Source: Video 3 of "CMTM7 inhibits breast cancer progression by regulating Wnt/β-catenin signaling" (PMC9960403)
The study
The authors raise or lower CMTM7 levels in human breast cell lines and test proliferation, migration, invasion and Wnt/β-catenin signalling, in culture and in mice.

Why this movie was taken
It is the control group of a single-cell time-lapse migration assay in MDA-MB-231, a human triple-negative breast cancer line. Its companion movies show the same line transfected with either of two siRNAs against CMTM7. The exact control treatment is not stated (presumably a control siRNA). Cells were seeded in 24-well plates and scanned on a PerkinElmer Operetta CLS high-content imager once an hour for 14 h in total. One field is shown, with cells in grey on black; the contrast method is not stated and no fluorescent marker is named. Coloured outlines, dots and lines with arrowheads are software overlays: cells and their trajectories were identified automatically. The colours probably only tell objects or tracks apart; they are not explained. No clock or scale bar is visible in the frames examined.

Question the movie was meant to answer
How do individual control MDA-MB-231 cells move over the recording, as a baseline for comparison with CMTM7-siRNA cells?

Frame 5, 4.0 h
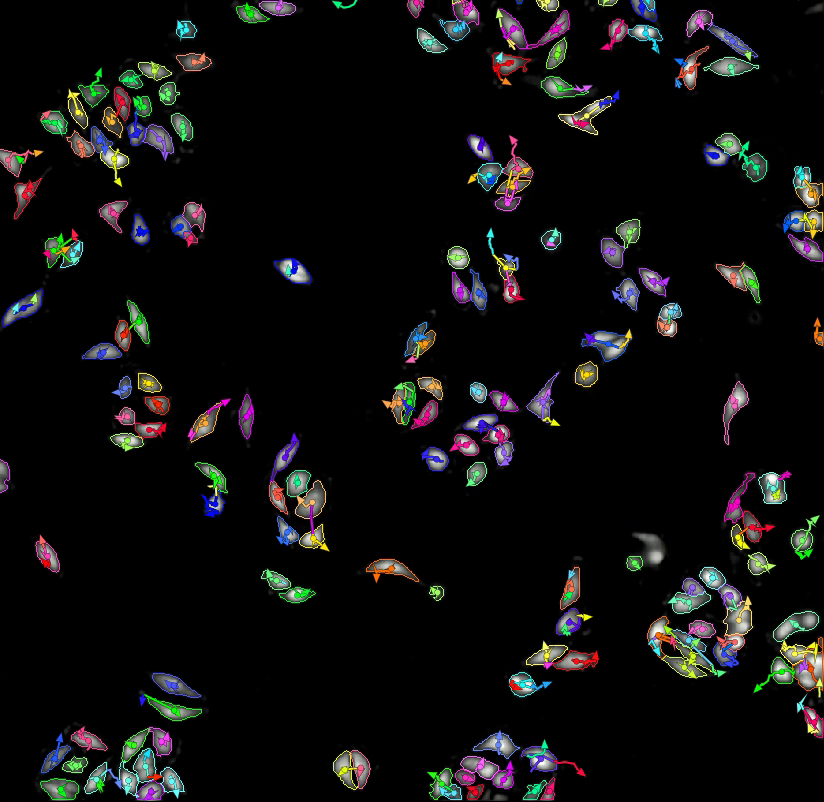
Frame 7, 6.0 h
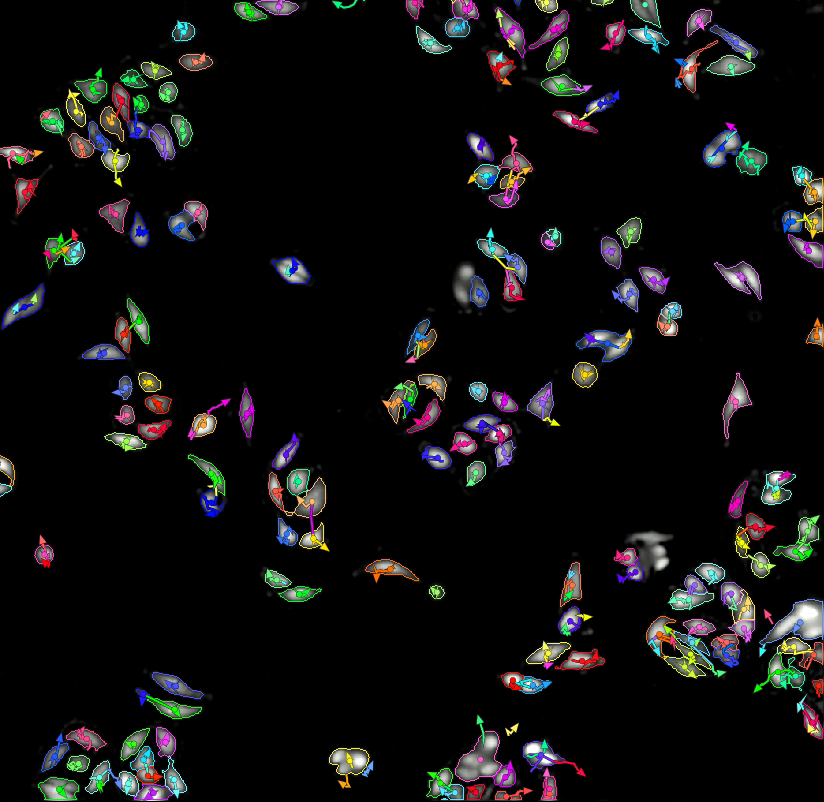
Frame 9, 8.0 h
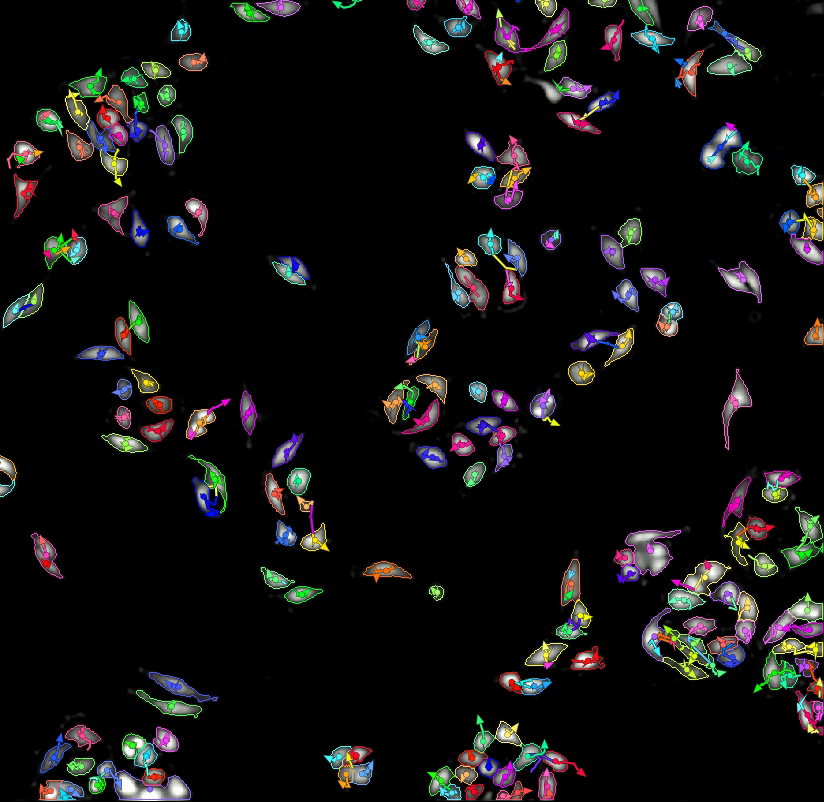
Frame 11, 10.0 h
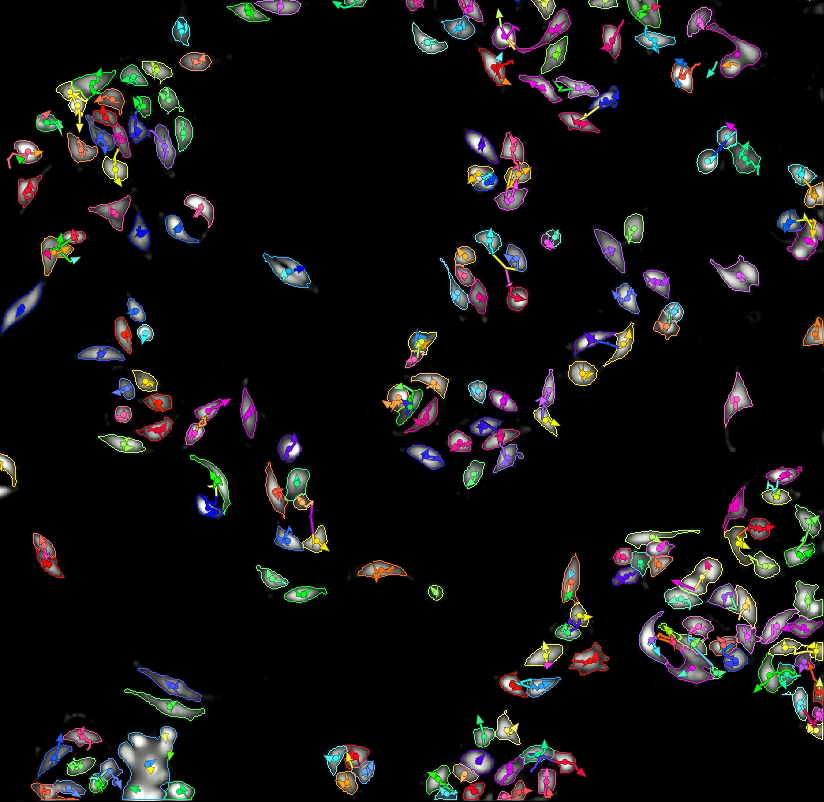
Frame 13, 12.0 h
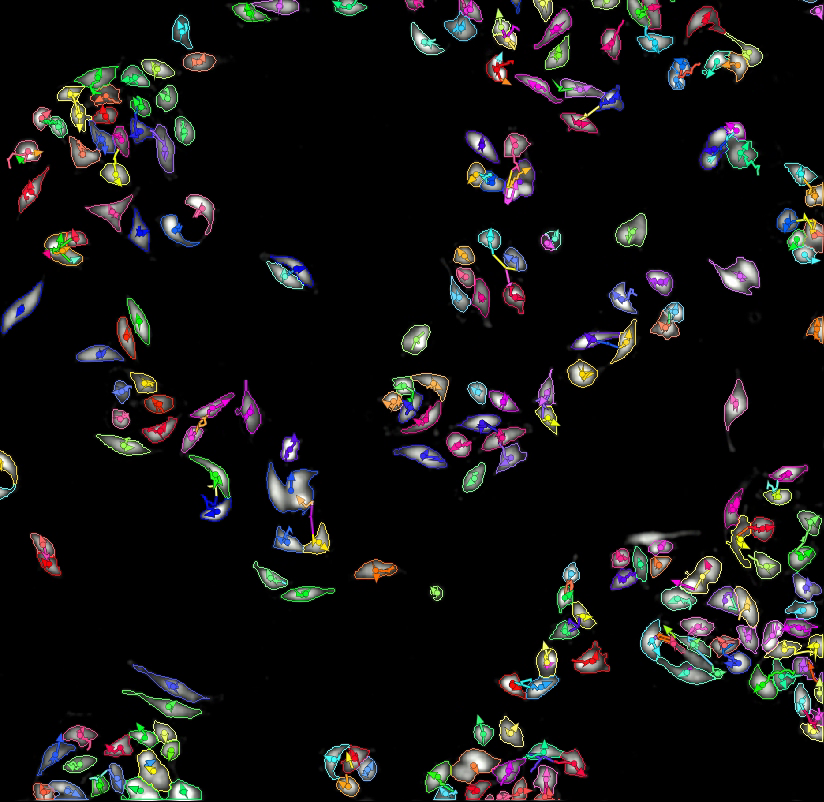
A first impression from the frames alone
Division contributes directly to tracked displacement and to track loss, so the migration readout may be coupled to proliferation. Seen: tracks branch at dividing cells and the two arrows point apart along the line of daughter separation, while undivided neighbours hardly shift; merged or lobed masses, some at dividing cells, often lose outlines. Inference: in a population this static, cleavage and re-spreading may supply much of the measured path, while errors fall preferentially on mitotic cells. Since the study also tests CMTM7 in proliferation, an apparent motility difference could partly reflect mitotic frequency.

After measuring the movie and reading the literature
Divisions and outline errors inflate cell tracks
When a breast cancer cell divides, or when the software splits one outline into two, the track jumps about five times the mean hourly step; in the control movie such branches and the hours around them hold about a quarter of the reconstructed path, but removing them does not erase the difference between the one control and two knockdown fields.

What could not be tested comes first. There is no nuclear marker, no arrested control, one field per condition and no export from the tracking software. The supplementary plot of this experiment, Fig. S5G, could not be displayed. Branches in the knockdown movies were not sorted into divisions and errors.

A dividing cell rounds up, cleaves and re-spreads, so its centre is replaced by two centres on either side. Sampled hourly, that can masquerade as migration. The first reader saw this and proposed that the readout is coupled to proliferation.

The event is real. In the chain left of the right-hand cluster, four cells round up, split and branch. In 10 clear mitoses the median mother-to-daughter jump is 12.5 px against an ordinary median step of 2.0 px/h, and steps in the 2 h either side exceed random sets of steps (p=0.0015).

Two parts need narrowing. First, only 10 of 39 branches are clear mitoses, with 6 probable and 6 unclear; 17 of 39 are outlines around an existing pair or mass that later separate. Their jump and angle match those of mitoses, so branching does not prove division. Second, the unoutlined masses at 14 h reflect the end of the file: in 5 of 5 movies unoutlined objects peak in frame 15 (11, 20, 14, 19, 25). New identities nearly vanish there, 2.1-3.6% of objects against 6.5-11.8% earlier. I infer that identities born in the last frame are mostly not drawn. Mid-movie single-frame identities and the minority of merges (13 of 89 objects) speak against a strict or merge-only rule.

The effect on speed is moderate. Branch jumps and the surrounding hours hold 24.6% of control path, but clear plus probable mitoses only 10.6%. Removing all branches lowers mean step by 15.5% in control, 11.1% in siCMTM7-2 and 9.0% in siCMTM7-3. Absolute speed is thus inflated, yet the knockdown-to-control ratio rises, from 1.60 and 1.47 to 1.69 and 1.58. In these three fields branching does not create the contrast. Net displacement of long tracks differs less, with medians nearly equal, so the knockdown effect itself is not established here.

In the passages read, the paper says only that trajectories were auto-identified and speed analysed. The phenomenon is in print: PMC4049640 tracked this line, reported abrupt motion and a speed peak at division, and named false division detection a leading error.

Verdict: an ordinary, known caveat, mixed with outline-splitting artefacts, that inflates speeds but does not explain the contrast between these fields.

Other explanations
1. Division drives the apparent CMTM7 motility difference (first reader). For: jumps are about five times the mean step, and removing all branches cuts the control mean by 15.5%. Against: clear plus probable mitoses with their windows hold 10.6% of control path, all branches 24.6%, against 21.2% and 15.7% in the knockdowns; the contrast grows after removal. As the main cause of the contrast between these fields: about 5%. For absolute speeds, a modest coupling is supported.
2. True post-mitotic motility burst. For: mean post-division step 3.96 px/h against 2.51; PMC4049640 reports abrupt MDA-MB-231 motion at division. Against: post-division median only 2.71 px/h, and outline splits show the same mean, 3.90. About 10% as main cause.
3. Errors fall preferentially on mitotic cells. For: unoutlined objects are brighter (95th percentile 205 against 160 in the main movie, and brighter in all five), and some frame-15 ones are rounding or lobed. Against: the excess is confined to the last frame, and no per-mitosis error rate was measured. Untested; about 30% as a minor bias.

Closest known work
PMC4049640 (opened): automated tracking of MCF-10A, MCF-7 and MDA-MB-231 at 2-min intervals. It reports that MDA-MB-231 instantaneous speed appears to peak at division with abrupt motion, that false division detection is a leading tracking error, and that overlapping daughters cause loss or false association, corrected offline. Same line, same phenomenon, same caution. Left over here: only the size of the effect in these five hourly movies and the last-frame dropout.
PMC10752880, CellTraxx (opened in part): at division the tracker normally follows the nearest daughter and starts a new track for the other; no biological coupling tested.
PMC5113068, Lineage Mapper (abstract only): detects mitosis and separates clumps mistaken for one cell.
PMC8296627 (abstract opening only): miR-182-5p/CMTM7 in breast cancer; different question.

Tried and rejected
First segmentation returned nothing, probably a time-out; the second broke outlines and missed the visible chain divisions, so it was rebuilt. Stage drift rejected. My first version of this report compared means that already left out the jumps (2.51 to 2.46), which understated the effect; the full comparison is 2.91 to 2.46. Net displacement of tracks spanning 12 or more frames shows a weaker contrast: mean 0.84 (control, n=104) against 1.25 (n=111) and 1.13 px/h (n=104), medians 0.69 against 0.75 and 0.70; the difference lies mainly in hourly steps and a fast tail. My pixel means for the two MCF-7 fields differ by only about 6%, against about 26% in Fig. 3G, so single fields need not match the published averages. The control MDA-MB-231 field has compact islands and looks more like the MCF-7 fields than the siRNA fields; noted, not pursued.

